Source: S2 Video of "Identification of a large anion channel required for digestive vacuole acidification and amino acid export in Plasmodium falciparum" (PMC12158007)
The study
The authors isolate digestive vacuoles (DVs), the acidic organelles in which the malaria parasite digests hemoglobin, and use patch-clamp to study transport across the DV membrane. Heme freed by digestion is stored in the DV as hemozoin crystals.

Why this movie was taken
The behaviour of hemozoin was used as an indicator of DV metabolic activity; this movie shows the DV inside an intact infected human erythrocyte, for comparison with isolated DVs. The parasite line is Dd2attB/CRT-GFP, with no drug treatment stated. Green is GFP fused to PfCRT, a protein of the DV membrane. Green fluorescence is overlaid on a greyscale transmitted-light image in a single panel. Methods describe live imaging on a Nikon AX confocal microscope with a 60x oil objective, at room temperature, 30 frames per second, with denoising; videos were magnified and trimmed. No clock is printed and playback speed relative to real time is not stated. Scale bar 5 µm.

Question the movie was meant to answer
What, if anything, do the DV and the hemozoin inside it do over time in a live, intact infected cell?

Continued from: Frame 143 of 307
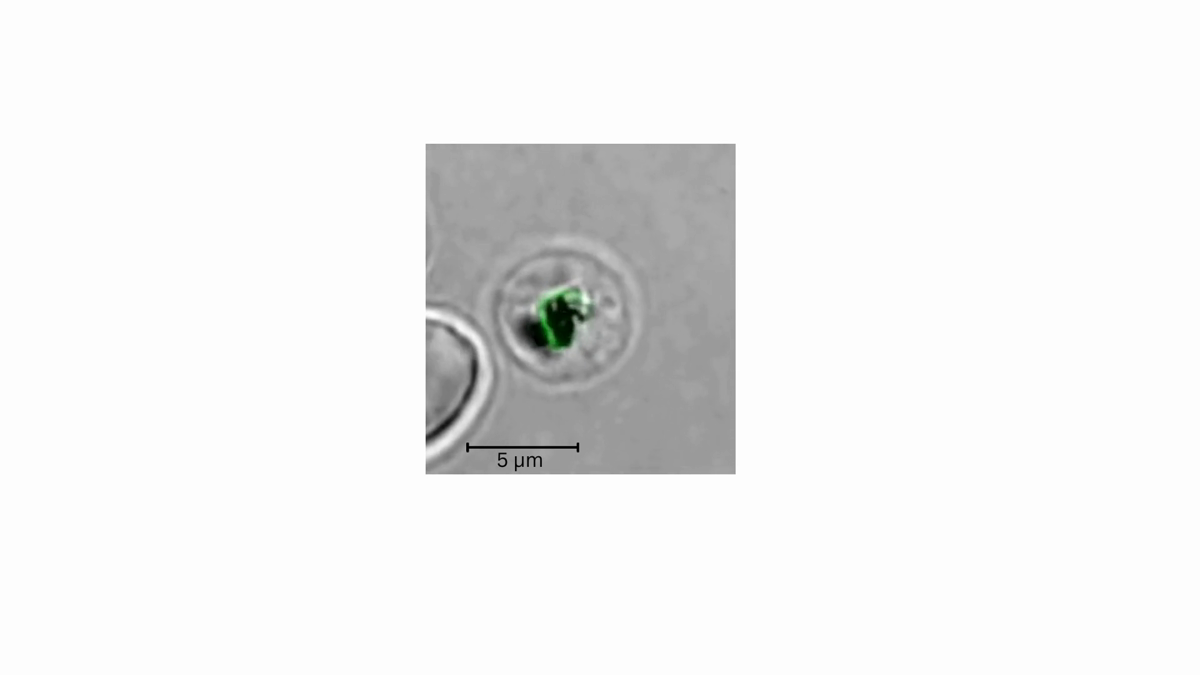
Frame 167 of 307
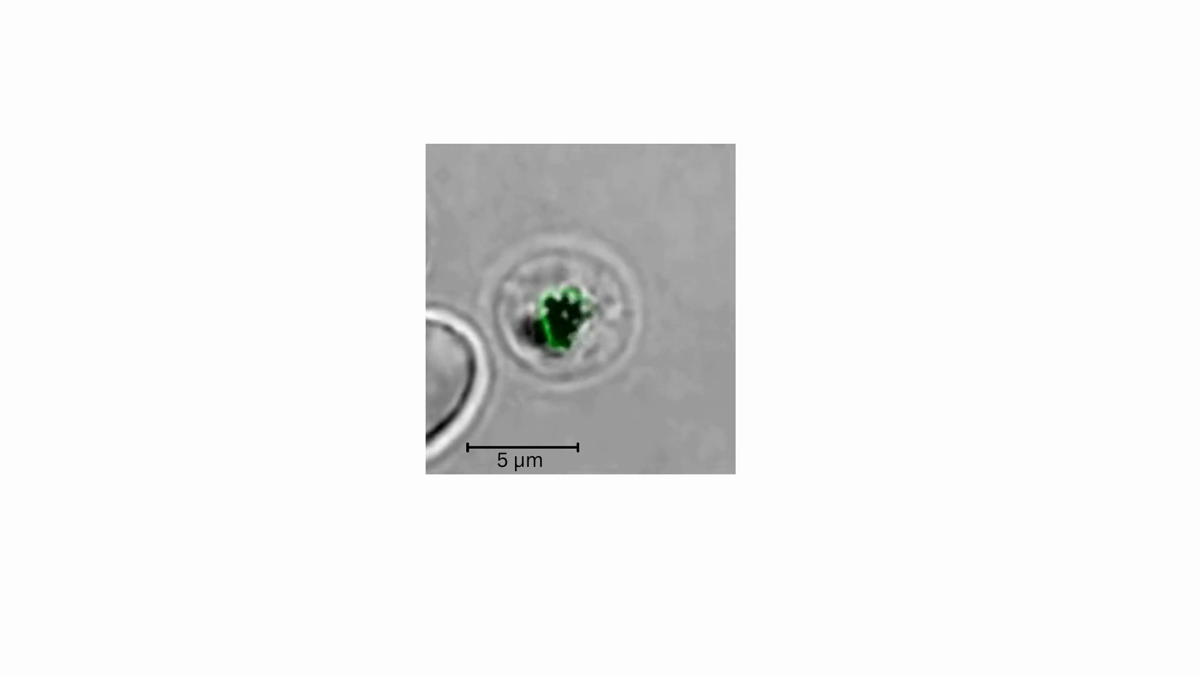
The hemozoin crystals leave their crowded position by the PfCRT-GFP flank and spread back across the DV. The column first stands upright with the hooked arm gone, then pigment reaches toward the weakly labelled side. Gaps appear in the middle and upper DV and mostly close, leaving a broad mass with one small central opening. Crowding against the flank was therefore temporary, as expected if crystals are not bound to PfCRT-bearing membrane.

Pigment has also withdrawn unevenly from the arch, and PfCRT-GFP shows in the notches between clumps. The scalloped border probably follows the crystals rather than new membrane folds, though small folds can't be excluded. The flank keeps its line throughout.

The dark body outside the DV lightens over the last few frames and a paler band runs through it, while the host cell's rim stays about as sharp as before. Crystals are therefore probably moving inside it too, blurred because they lie at another depth. Mixing continues without slowing, and its energy source remains unresolved.

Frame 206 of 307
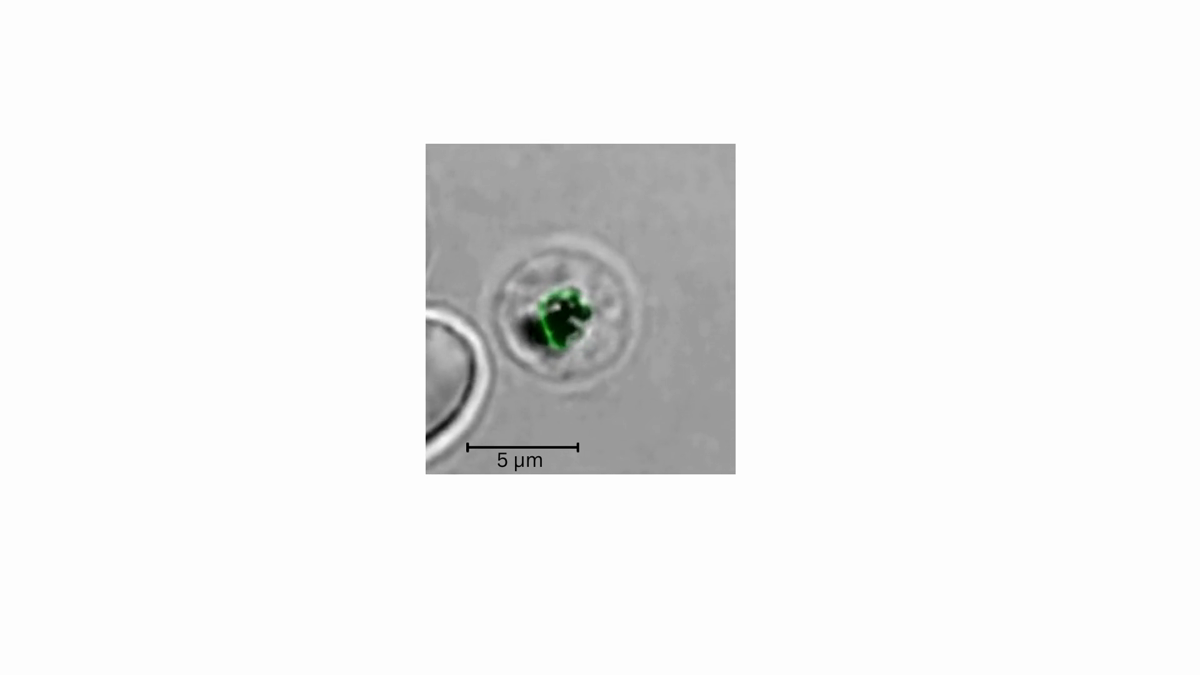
The hemozoin crystals go through another round of dispersal, crowding and spreading, still without a lasting arrangement. Gaps first scatter through the broad mass and partly close, then a wider one opens across the upper DV, setting a few clumps apart beneath the arch. Pigment next crowds toward the PfCRT-GFP flank. It finally spreads into a thick lobe on the weakly labelled side, reaching about 2.2 µm from the flank, while a fluid pocket opens beside the upper flank.

A slit now undercuts that lobe, close to where the earlier notch formed. Without a labelled edge it is probably fluid between crystals again, but its return means a persistent fold out of focus can't be fully dismissed.

The dark body outside the DV darkens again within two frames at the start of the interval and stays large, so the lightening in the last note was not pigment loss. A change that brief fits crystals turning or shifting inside it.

Motion has not slowed over nearly 7 s, if playback is real time. Thermal motion would persist too, so persistence alone does not show metabolic drive.

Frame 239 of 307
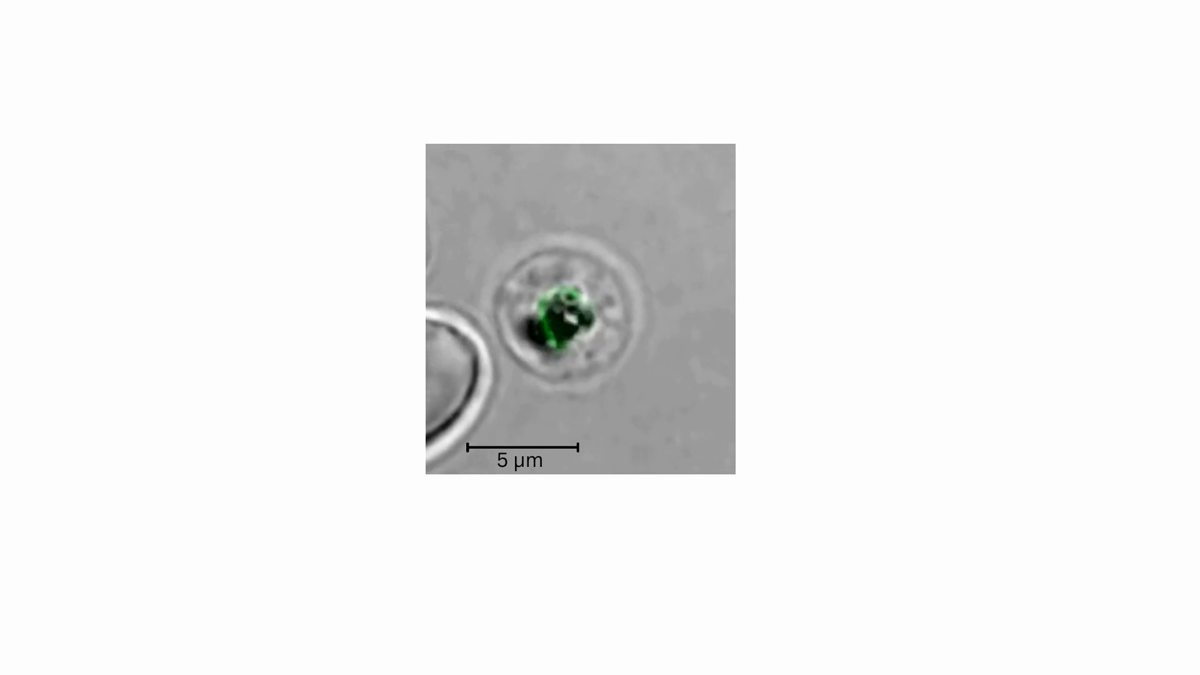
The hemozoin crystals keep separating and regrouping, and the slit that undercut the side lobe has not lasted. The pigment first narrows toward the PfCRT-GFP flank, leaving only a blurred grey patch on the weakly labelled side, probably crystals out of focus. It then closes into a broad mass, splits into finger-like clumps beneath the arch, and fills in again. By the end the lobe has rejoined the main mass around an angular opening. The slit's loss further weakens the idea of a persistent membrane fold there. The opening outshines the surrounding cytoplasm, perhaps because neighbouring crystals refract light into it, so brightness alone does not show an empty lumen.

A small clump, possibly a single crystal, now sits apart beneath the arch, ringed by PfCRT-GFP. Sloping DV membrane seen around it is the likeliest explanation, though a small labelled vesicle is possible.

The DV stays in place while its contents mix, with no sign of slowing.

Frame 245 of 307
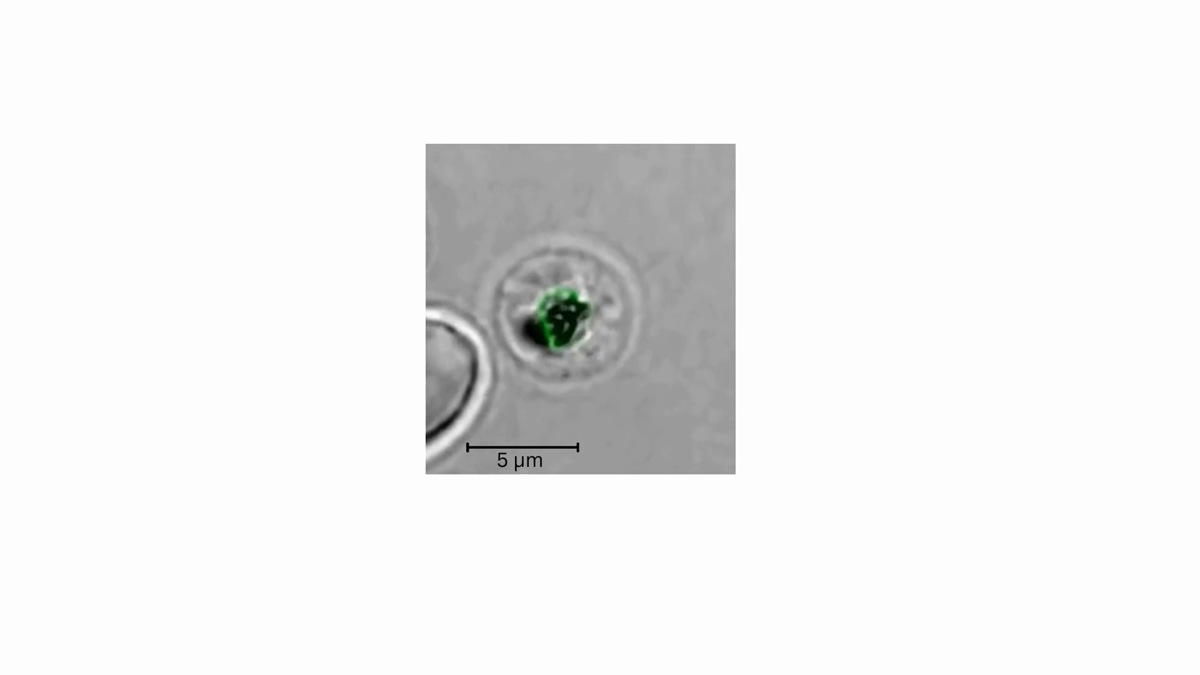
The hemozoin crystals break up the side lobe and regroup within six frames, about 0.2 s if playback is real time. Upright slits first split the pigment into parallel clumps. These close into a denser mass, which pushes a corner toward the upper, weakly labelled side and ends peppered with small gaps. The large angular opening is gone, so it was just another passing space between crystals.

The clump beneath the arch no longer sits apart, and its PfCRT-GFP ring has given way to a continuous band along the arch. That makes a separate labelled vesicle less likely and favours DV membrane seen around a mobile crystal.

Where the lobe has withdrawn, a grey pocket remains, bordered by a thin bright edge with faint PfCRT-GFP. This is probably pigment-free lumen reaching the DV's far wall, which fits a DV wider than its bright outline. The host cell's rim is about as sharp as before, so the withdrawal of crystals, not a focus shift, probably uncovered it. The main flank stays in place.

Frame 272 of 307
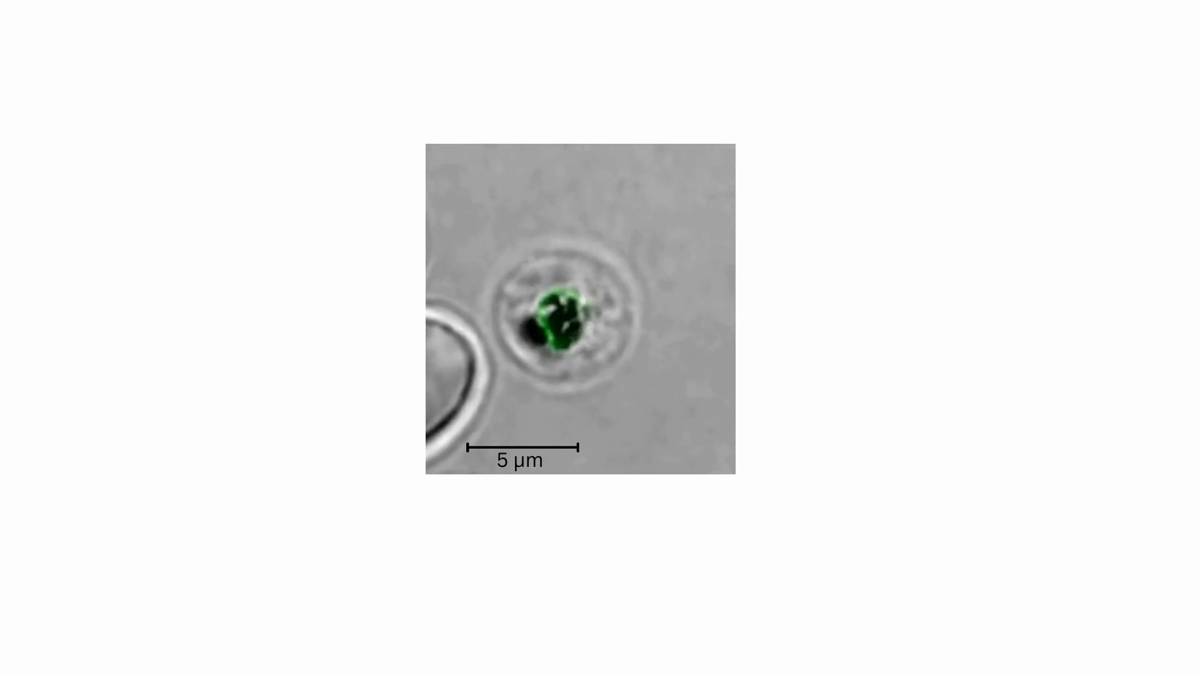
The hemozoin crystals pass through several more groupings and settle into none. They first clear the whole strip beside the upper PfCRT-GFP flank, then a short arm reaches toward the upper, weakly labelled side, about 2.2 µm from that flank. The mass next draws in and splits around narrow slits. By the end the arm is gone, leaving only a grey smudge with faint PfCRT-GFP haze, probably out-of-focus crystals or sloping membrane. Separate openings now lie near the upper flank, under the arch and low in the mass, while pigment fills a rounded base.

The pocket and thin bright edge from the last note have also disappeared, partly behind returning pigment. My reading of that edge as the DV's far wall is therefore less secure, although the host cell's rim is only slightly softer, so any focus change was small.

The flank looks slightly waisted where pigment gaps meet it, but PfCRT-GFP runs within about 0.05 µm of its usual line. Crystals, not the membrane, probably give that impression. No squeezing accompanies the mixing, which still fits thermal or metabolically driven motion.

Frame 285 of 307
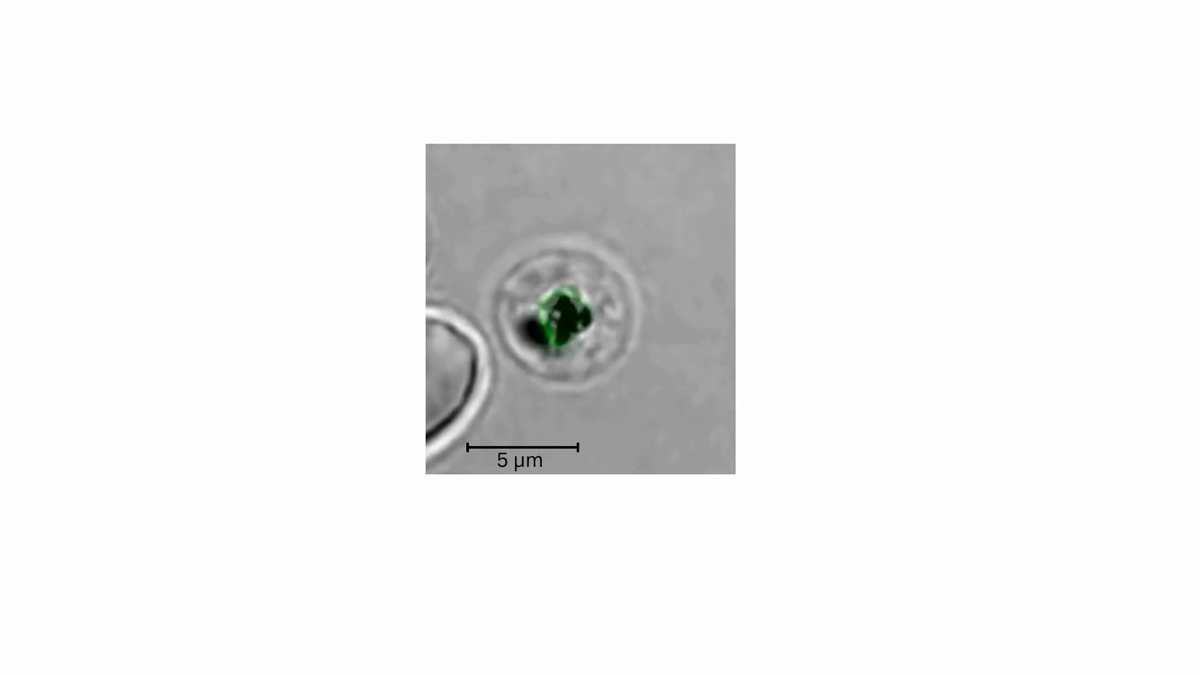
The hemozoin crystals shift toward the weakly labelled side of the DV, leaving a broad pigment-free zone beneath the arch and beside the upper PfCRT-GFP flank. The mass first breaks up around scattered gaps and partly closes. A knob of crystals then pushes out on the weakly labelled side, to about 2.3 µm from the flank, and the remaining pigment draws away from the flank, all within about 0.4 s if playback is real time. Because the knob stays while the gaps around it change, crystals have probably moved into real lumen there.

PfCRT-GFP now continues from the arch down toward that knob, so the idea of a wider DV, which I had called less secure, regains support, although the membrane beyond the knob is still poorly resolved. The cleared zone looks as grey as the cytoplasm, as fluid without crystals would.

The flank and arch stay within about 0.1 µm of their usual positions, so the crystals shift inside a DV that does not visibly move. The one-sided shift resembles earlier crowding in reverse, and does not by itself show directed transport.

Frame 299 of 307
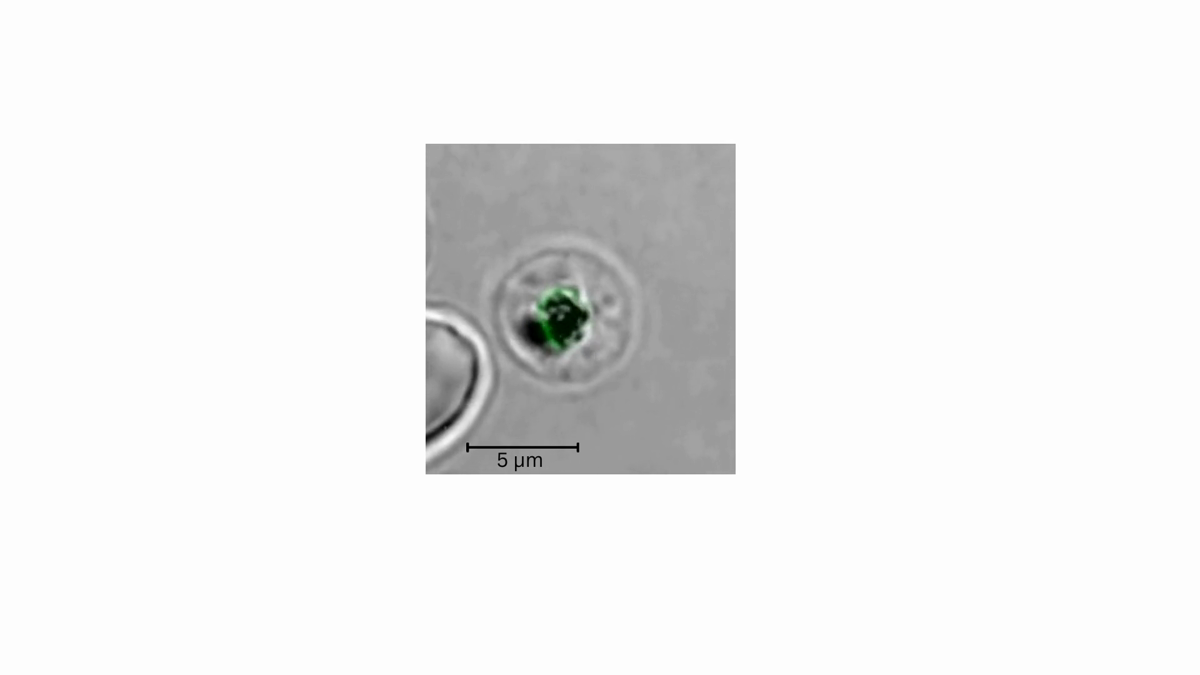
The hemozoin crystals undo their one-sided shift and spread across the DV again, so that displacement was another passing arrangement. Clumps first fan out toward the arch while the knob persists. The knob then draws in, gaps run through the mass, and pigment reaches back toward the weakly labelled side around a branching opening. By the end, pigment fills most of the cleared zone and spans about 2 µm, from the PfCRT-GFP flank to the far side, with only small gaps in its upper half. That simultaneous reach supports a lumen wider than the bright outline, and the host cell's rim stays about equally sharp, so a focus shift is unlikely to account for it.

The labelled flank and arch hold their place to within about 0.1 µm, so crystals are redistributing within the DV without visible squeezing. Near the movie's end, about 10 s if playback is real time, they remain mobile and unaggregated. This shows a fluid lumen, but attributing the motion to metabolism would need comparison with inhibited or dead parasites, because thermal motion alone remains possible.

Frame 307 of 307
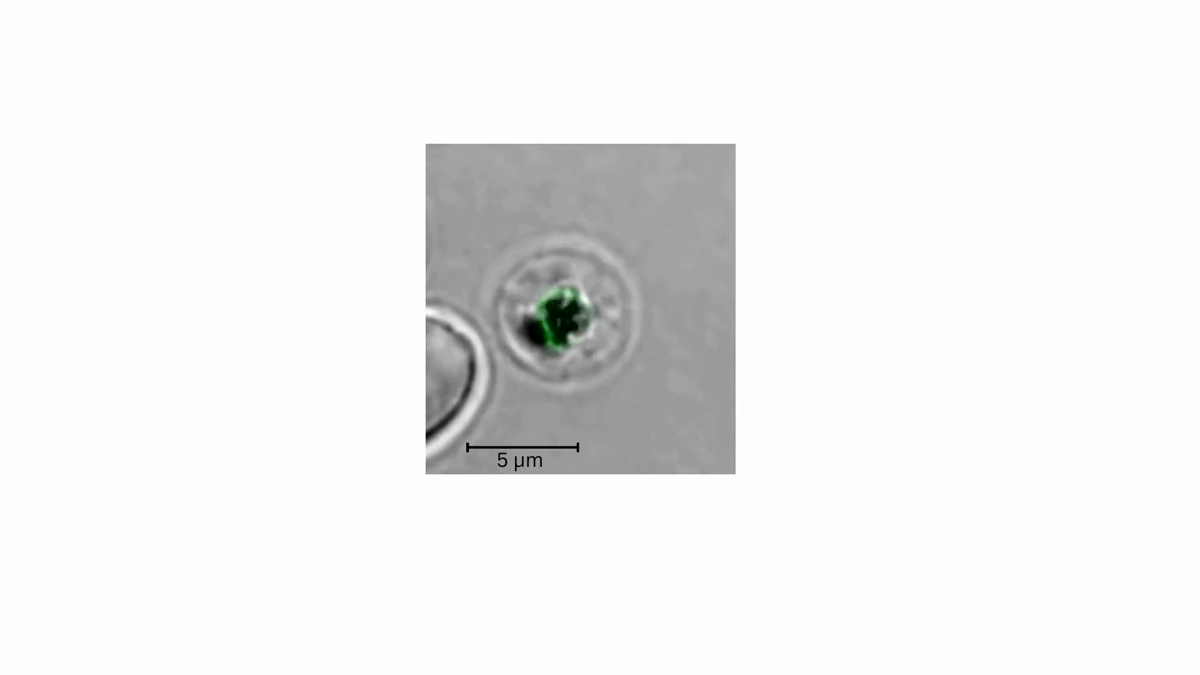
The hemozoin crystals are still rearranging as the movie ends. The branching opening breaks into scattered gaps, the pigment briefly closes into a dense mass, and it opens again within about 0.3 s if playback is real time. Crystals finally leave a wedge of fluid beneath the arch and a grey pocket on the weakly labelled side, while filling the base beside the PfCRT-GFP flank. A thin, hazy band still borders that pocket, so it is probably lumen emptied of crystals, again fitting a wider DV, though out-of-focus pigment could look similar.

Over the whole movie, the DV keeps its place and its labelled flank stays within about 0.1 µm, while its crystals continually separate and regroup, without lasting clumping, steady circulation or visible slowing. PfCRT-GFP has dimmed by about a third along the way. This is probably photobleaching, since the fading is gradual and the outline does not change, and it need not mean that PfCRT left the membrane.

The continued motion shows a fluid lumen inside an intact infected cell and gives a reference for isolated DVs. Whether metabolism adds to thermal motion remains untested here; comparison with inhibited or dead parasites would be needed.

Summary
The parasite digests host hemoglobin in its acidic digestive vacuole (DV) and locks the released heme into hemozoin. In this intact red cell, the crystals behave as loose particles in fluid, inside a DV that PfCRT-GFP outlines and that keeps its place. Times assume 30 frames per second playback. The pigment begins as a gapped mass (0 s); even the tapered base partly clears by 0.4 s and again at 1.8 s. It crowds against the labelled flank at 4.7 s, spreads back by 5.5 s, and regroups within 0.2 s near 8.1 s. It shifts to the weakly labelled side by 9.5 s, returns by 9.9 s, and is still moving at the end (10.2 s). The arrangement changes greatly even between successive frames. No grouping lasted, and neither steady circulation nor slowing appeared. The labelled flank stayed within about 0.1 µm, so no squeezing accompanied the mixing. PfCRT-GFP dimmed by about a third, probably through photobleaching. Digestion, proton pumping and crystal growth were not visible.

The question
In a live, intact infected cell, the hemozoin crystals tumble, separate and regroup continually, while the DV membrane shows no measurable movement where it is clearly labelled. Frames 1, 67, 143, 245 and 307 show different crystal arrangements against the same labelled flank. The movie answers the descriptive question clearly, for one cell over about 10 s. It only partly supports using motion as an indicator of metabolic activity, because thermal motion could look the same and no inhibited or dead parasite is shown. The study's other movies help. Pigment still shifts in an isolated DV held on a patch pipette (S1), and a freshly harvested DV keeps changing outline (S3). In the DV filmed for loss of tumbling after about 1 h (S4), the pigment's outline is nearly fixed for a minute. Motion can therefore be lost from an isolated DV, but S4 does not show why: energy may run out, or crystals may stick or crowd, and that whole DV is also still.

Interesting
First, the dark body beside the DV shows no distinct PfCRT-GFP outline, yet its shading fluctuates more than the cytoplasm does, and a paler band briefly crosses it (frames 166-167). It probably holds moving crystals too, in a second parasite's DV or a lobe of this one, outside the confocal plane but visible in transmitted light. Confidence is moderate for moving pigment and low for whose it is; a z-stack with a DNA stain would test it.

Second, crystals repeatedly reach beyond the bright outline on the weakly labelled side, up to about 2.3 µm from the opposite flank (frames 225, 239 and 282). The DV is probably wider there, with membrane sloping out of focus; uneven PfCRT distribution is possible. Confidence is moderate for the width, low for uneven PfCRT. A z-stack with a second DV membrane marker and a lumen dye would separate these.

Third, crystals crowd together and against the membrane (frame 143) yet always come apart. Their surfaces may resist sticking, perhaps through charge or a lipid coat. Confidence is high for reversibility, low for the cause. Tracking crystals while changing DV pH, with ATP-depleted and killed controls, would test adhesion and metabolic drive.

